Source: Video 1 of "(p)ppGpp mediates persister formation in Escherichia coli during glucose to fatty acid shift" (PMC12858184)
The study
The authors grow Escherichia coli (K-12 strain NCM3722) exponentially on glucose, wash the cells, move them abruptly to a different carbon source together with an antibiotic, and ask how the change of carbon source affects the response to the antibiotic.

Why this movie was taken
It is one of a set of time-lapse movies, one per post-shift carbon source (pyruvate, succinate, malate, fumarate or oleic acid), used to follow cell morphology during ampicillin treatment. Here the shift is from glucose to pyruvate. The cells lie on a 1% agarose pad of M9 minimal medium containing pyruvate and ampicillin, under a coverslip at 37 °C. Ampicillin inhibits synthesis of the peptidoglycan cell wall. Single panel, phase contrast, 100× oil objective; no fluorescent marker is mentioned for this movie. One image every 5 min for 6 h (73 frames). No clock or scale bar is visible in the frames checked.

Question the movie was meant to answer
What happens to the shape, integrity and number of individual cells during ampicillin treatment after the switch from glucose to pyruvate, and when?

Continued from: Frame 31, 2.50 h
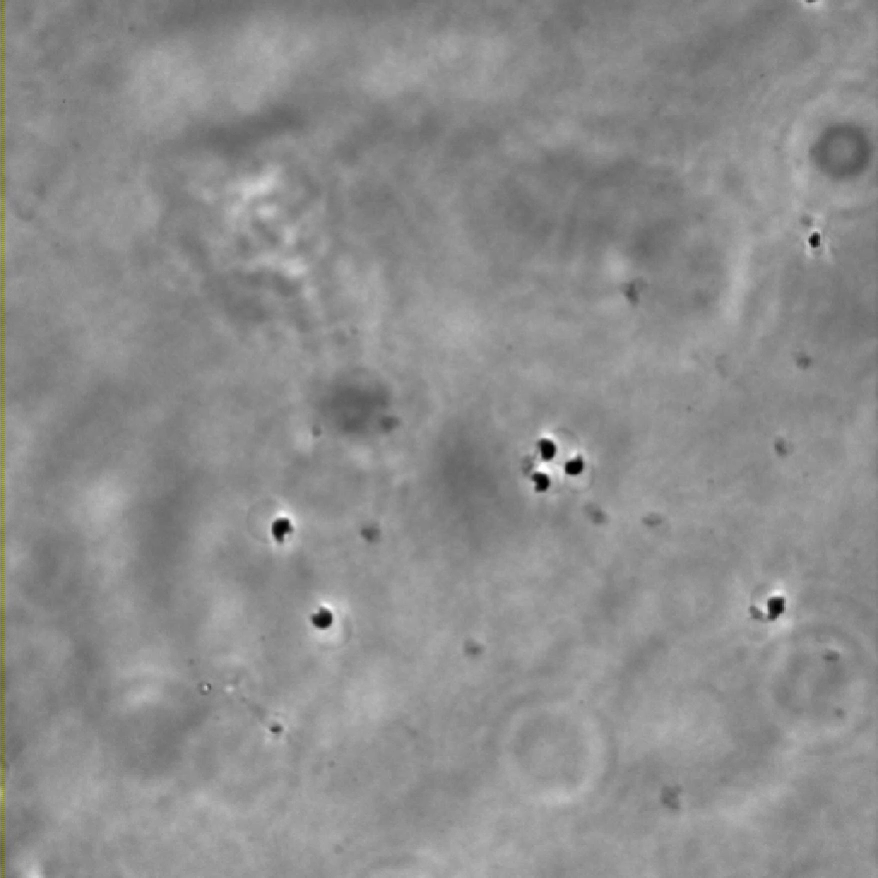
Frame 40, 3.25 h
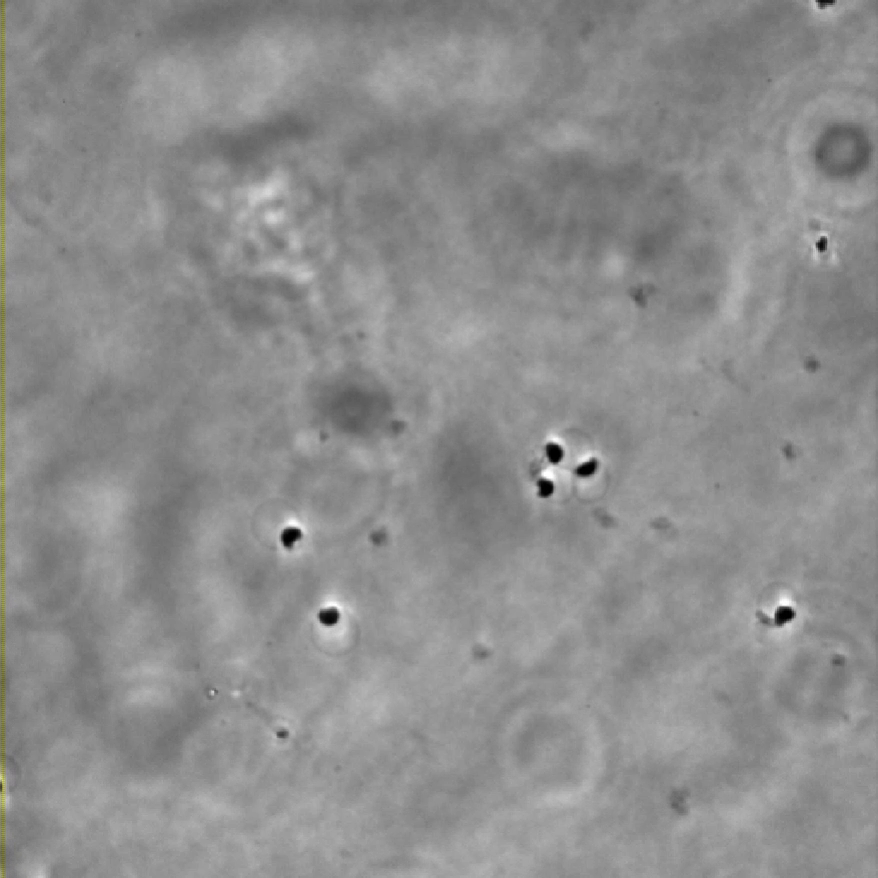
The wall-damaged cells keep inflating the dilute compartment while their dense cytoplasm stays compact, so the two are increasingly uncoupled. Over these 45 minutes the rims beside the lone cells and the surviving member of the pair widen by roughly 20–35%, and the lower lone cell's dark body becomes a smoother oval at one side of its rounded vesicle. The bodies barely enlarge meanwhile. This fits water entering a periplasm that traps solutes beneath a lifted outer membrane, with added membrane perhaps helping it expand. In penicillin-treated spheroplasts of a related enterobacterium, the outer membrane expands faster than the plasma membrane and leaves a large, DNA-free periplasmic space (PMC7264237). Large blebs remain possible.

In the loose group the rims also enlarge, and one cell is reshaped into an oblong body by about 2.83 h. It moves slightly away from its two neighbours, probably pushed or deformed by swelling envelopes. The oblong shape is not evidence of recovered rod growth.

All six bulged cells remain dark, so main-body rupture has paused again. None divides, and viability remains unknown; dark bodies newly exposed at the edges came in with field drift.

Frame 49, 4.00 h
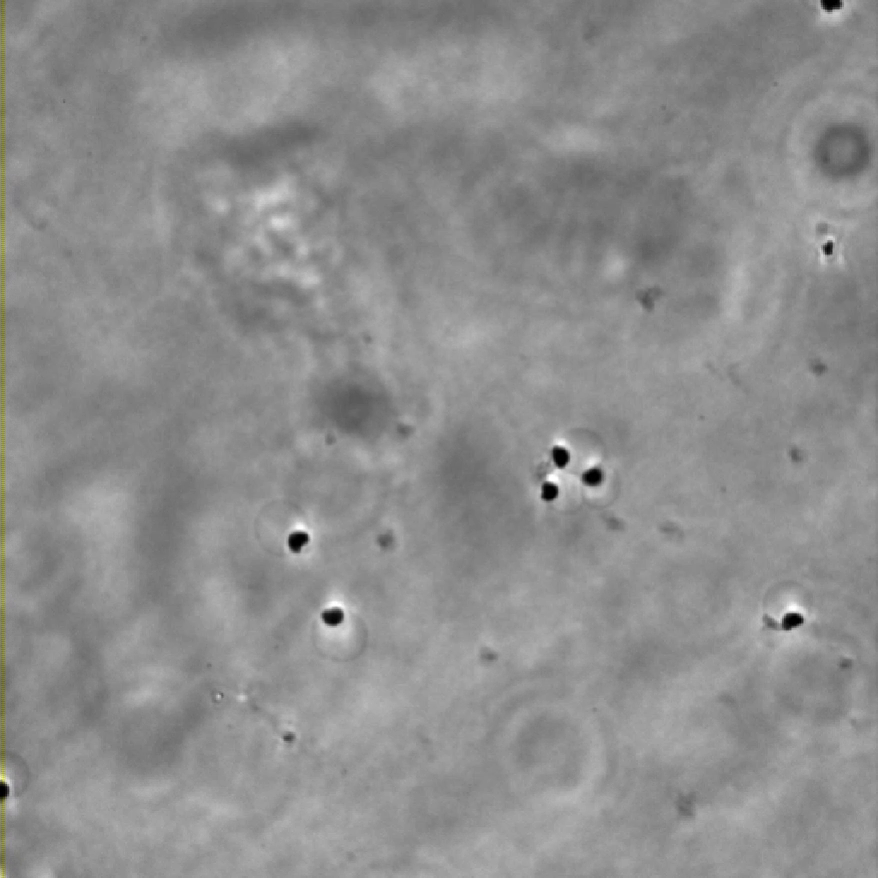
The wall-damaged cells continue their slow two-compartment swelling without crossing into lysis. All six bulged cells stay dark and about the same size over these 45 minutes, so their inner membranes probably still hold most of the cytoplasm. The vesicles on the two lone cells and on the surviving member of the pair each widen by about 11–15%, without a visible burst. The lower lone cell's body shifts slightly away from its vesicle's centre, as if the expanding envelope displaces it. This still fits water entering a solute-rich periplasm, though large blebs are not excluded.

The oblong member of the loose group keeps its shape through about 3.83 h, then is a compact, rounder body by 4.00 h. Its earlier elongation was therefore temporary, which supports deformation over regained rod growth; a soft body without a shape-setting sacculus would relax this way, although tilting could look similar.

No cell divides or rebuilds a rod. Slow envelope swelling may be passive, so it does not show that these cells are alive.

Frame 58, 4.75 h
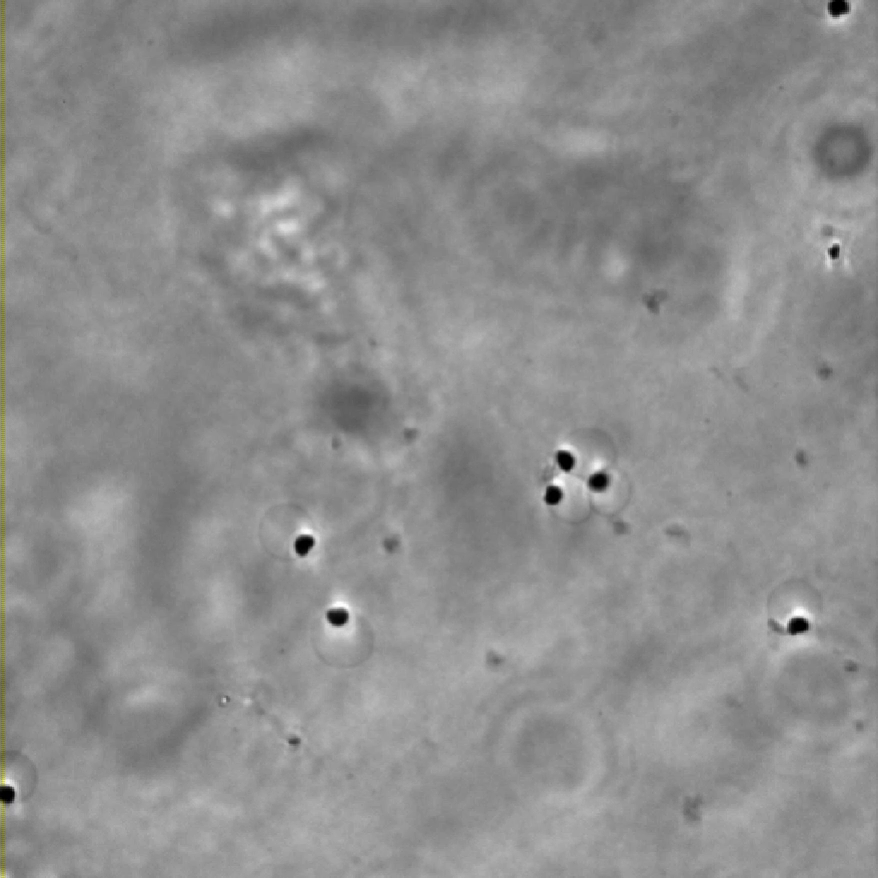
The wall-deficient cells keep inflating their dilute envelopes while the dense cytoplasm stays compact, and none lyses. Over these 45 minutes the lower lone cell's vesicle widens by about 10%, and its dark body is displaced further toward one side. The surviving member of the pair gains a rim about 13% wider. In the loose group, each body now sits beside its own clearer round envelope, and these press against one another, so the three cells remain separate units. The upper lone cell's vesicle widens only about 4%.

If the vesicles are roughly spherical, the larger increases require about a quarter more membrane. Bilayers generally tear after stretching only a few percent, so water entry alone is unlikely to suffice: folded membrane may be unfolding, or lipid may still be added. New lipid, perhaps made from pyruvate-derived acetyl-CoA, would imply residual metabolism, but phase contrast cannot show this. All six bulged cells stay dark, with no division or restored rod shape.

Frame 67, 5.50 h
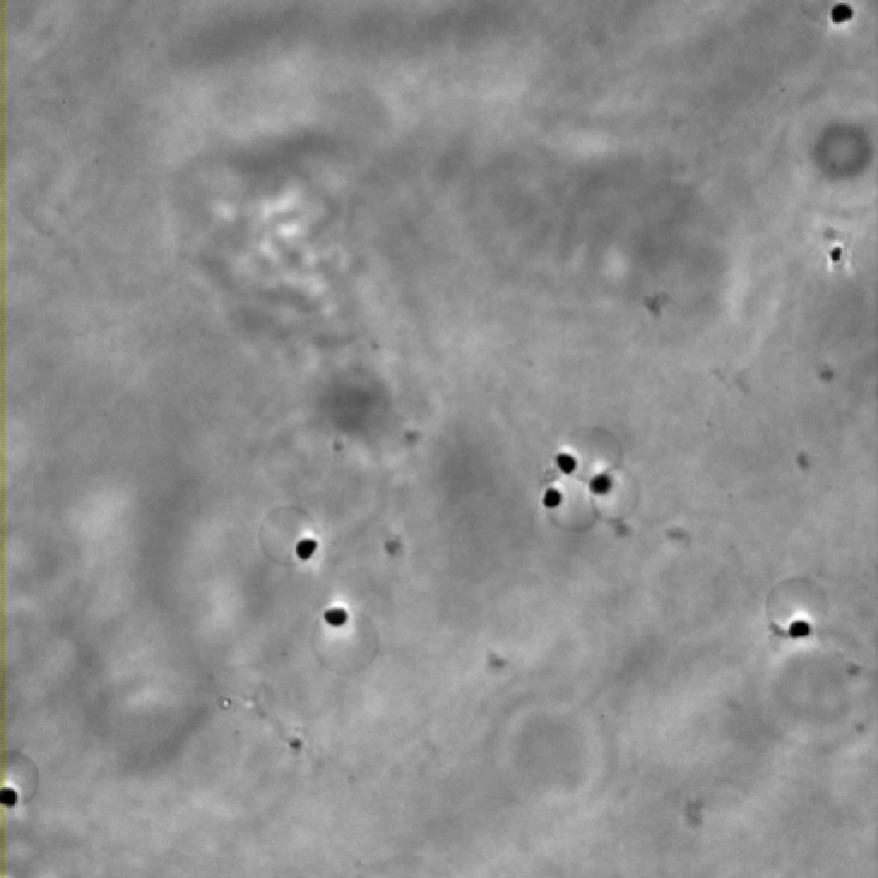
The wall-deficient cells are still expanding their dilute envelopes at a slow, steady pace, with no burst and no visible loss of cytoplasm. The vesicles on the lower lone cell and on the surviving member of the pair each widen by another 10–15%, and the three rims in the loose group also spread. The upper lone cell's vesicle changes little. The dense bodies stay compact and dark; the lower lone cell's body is nudged further from its vesicle's centre, as expected if the swelling envelope pushes it.

Two successive rounds of widening make stretching alone even less plausible. Added lipid or unfolding membrane could explain it, but the sphere-based estimate has a limit: vesicles flattening between pad and coverslip would also look wider without needing as much new membrane. Continued expansion is therefore suggestive, not proof, of metabolism.

No cell divides or regains a rod shape, so any survivors are persisting without visible proliferation.

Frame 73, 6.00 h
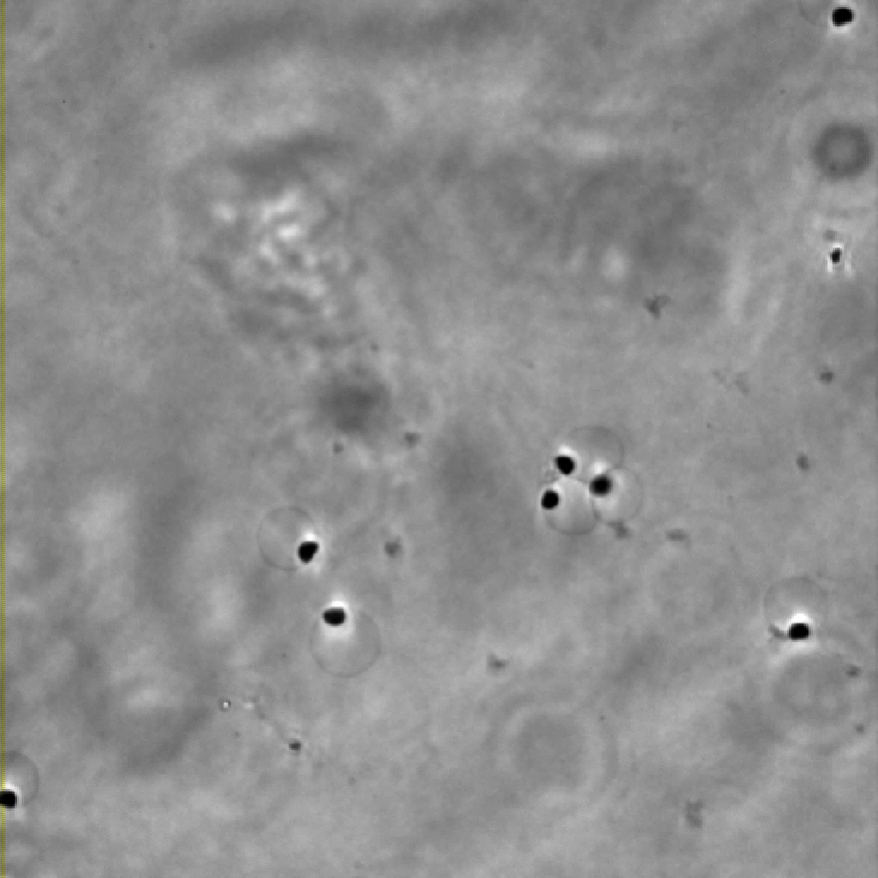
The wall-deficient cells end the six hours as they have been for hours: dense cytoplasm held compactly beside a dilute envelope that is still slowly swelling. The envelopes of both lone cells and of the surviving member of the pair widen by only about 5–7%, near the limit of measurement, and in the loose group the bodies are nudged marginally apart. Bodies that drifted in at the edges look equally dense, and one has a similar vesicle.

All six bulged cells stay dark, so none has ruptured since one member of the pair emptied at about 1.58 h. Lysis therefore came mostly early, while cells were still elongating, and left a bulged remainder. Since 2.50 h the bodies' outlines have grown by only about 7–25%, partly perhaps through focus, while vesicle areas have multiplied, and none divides, unlike proliferating wall-less L-forms in other work. They look more like the non-dividing spheroplasts that some related bacteria form under β-lactams, which can regrow once the drug is removed (PMC8853513). The inner membrane probably remains a barrier, but metabolic arrest and death with retained contents look alike here. Only drug removal and regrowth could test survival, and field drift prevents a reliable surviving fraction.

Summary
*E. coli* normally holds turgor with a peptidoglycan wall that growth must continually cut and resynthesise. Ampicillin blocks the crosslinking, so remodelling weakens the wall. The cells did not visibly arrest after the shift to pyruvate: rods that stayed smooth lengthened by about 6–7% in 0.25 h and 11–23% in 0.42 h, without dividing. The first deformed or paling cells appeared at 0.17–0.25 h, and three clear ghosts were present by 0.33 h. From then until about 0.92 h, most rods bulged, often near midcell, and then became pale ghosts; a few showed no bulge between frames. The last clear rod bulged by 1.17 h.

Rupture then almost stopped. One late cell, a member of a side-by-side pair, probably emptied at 1.50–1.58 h into a grey disc that faded from 2.08 h. The six remaining bulged cells rounded up and, beginning with the lone cells at about 1.3–1.5 h, developed pale vesicles that enlarged through 6.00 h beside compact, dark cytoplasm. These are probably outer membranes lifted over a swollen periplasm. No cell visibly divided or regained rod shape.

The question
The movie answers shape and timing clearly, integrity and number only partly. Smooth rods (0.00 h) lengthened, then became bulged or pale cells (0.42 h), and by 1.25 h no clear rod remained in view. Probable loss of contents was concentrated between about 0.25 and 0.83 h, with one later case. Of roughly 22 rods that could be followed, about 16 lost their contents and six kept dense bodies to the end, with large vesicles (4.00 and 6.00 h).

No division was seen, so intact cells decreased without visible replacement. Field drift, detachment and uncertain early fates make these counts approximate. Dark contents do not establish viability. There is no no-drug or unshifted control. The companion movies differ mainly in timing and outcome: with fumarate most rods are still intact at about 0.9 h, and many survivors later form the same vesicles; with malate most cells become ghosts within the first hour; with succinate rods elongate for longer and then mostly fade. The vesiculated state is therefore not specific to pyruvate.

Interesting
1. Cytoplasm and envelope uncouple. Vesicles reach about three body widths while the dense bodies stay compact. I am confident there are two compartments, but only moderately that the pale one is periplasm, although penicillin-treated spheroplasts of a related enterobacterium do form a large periplasmic space because their outer membrane expands faster (PMC7264237). Inner-membrane, outer-membrane and periplasmic fluorescent markers would distinguish this from blebbing.

2. Vesicles widen for hours, from about two to over three body widths between 2.50 and 6.00 h, more than bilayer stretching readily allows. Ongoing lipid synthesis is possible, but unfolding or flattening could contribute; confidence is low. Test with cerulenin, an inhibitor of fatty-acid synthesis, and three-dimensional imaging.

3. Most cells that bulged early lysed, while most that bulged late persisted, although the cell with the early protrusion also survived and one bulged member of the pair held for about an hour before emptying. Slower wall remodelling, falling turgor or outer-membrane support could explain this. In other work bulges last about three minutes, but tens of minutes when turgor is lowered by hyperosmotic shock (PMC8372035). The pattern is moderately secure, its cause not. Single-cell growth rates before bulging, osmotic shifts and outer-membrane stiffness mutants would test it; washing out ampicillin would test viability.

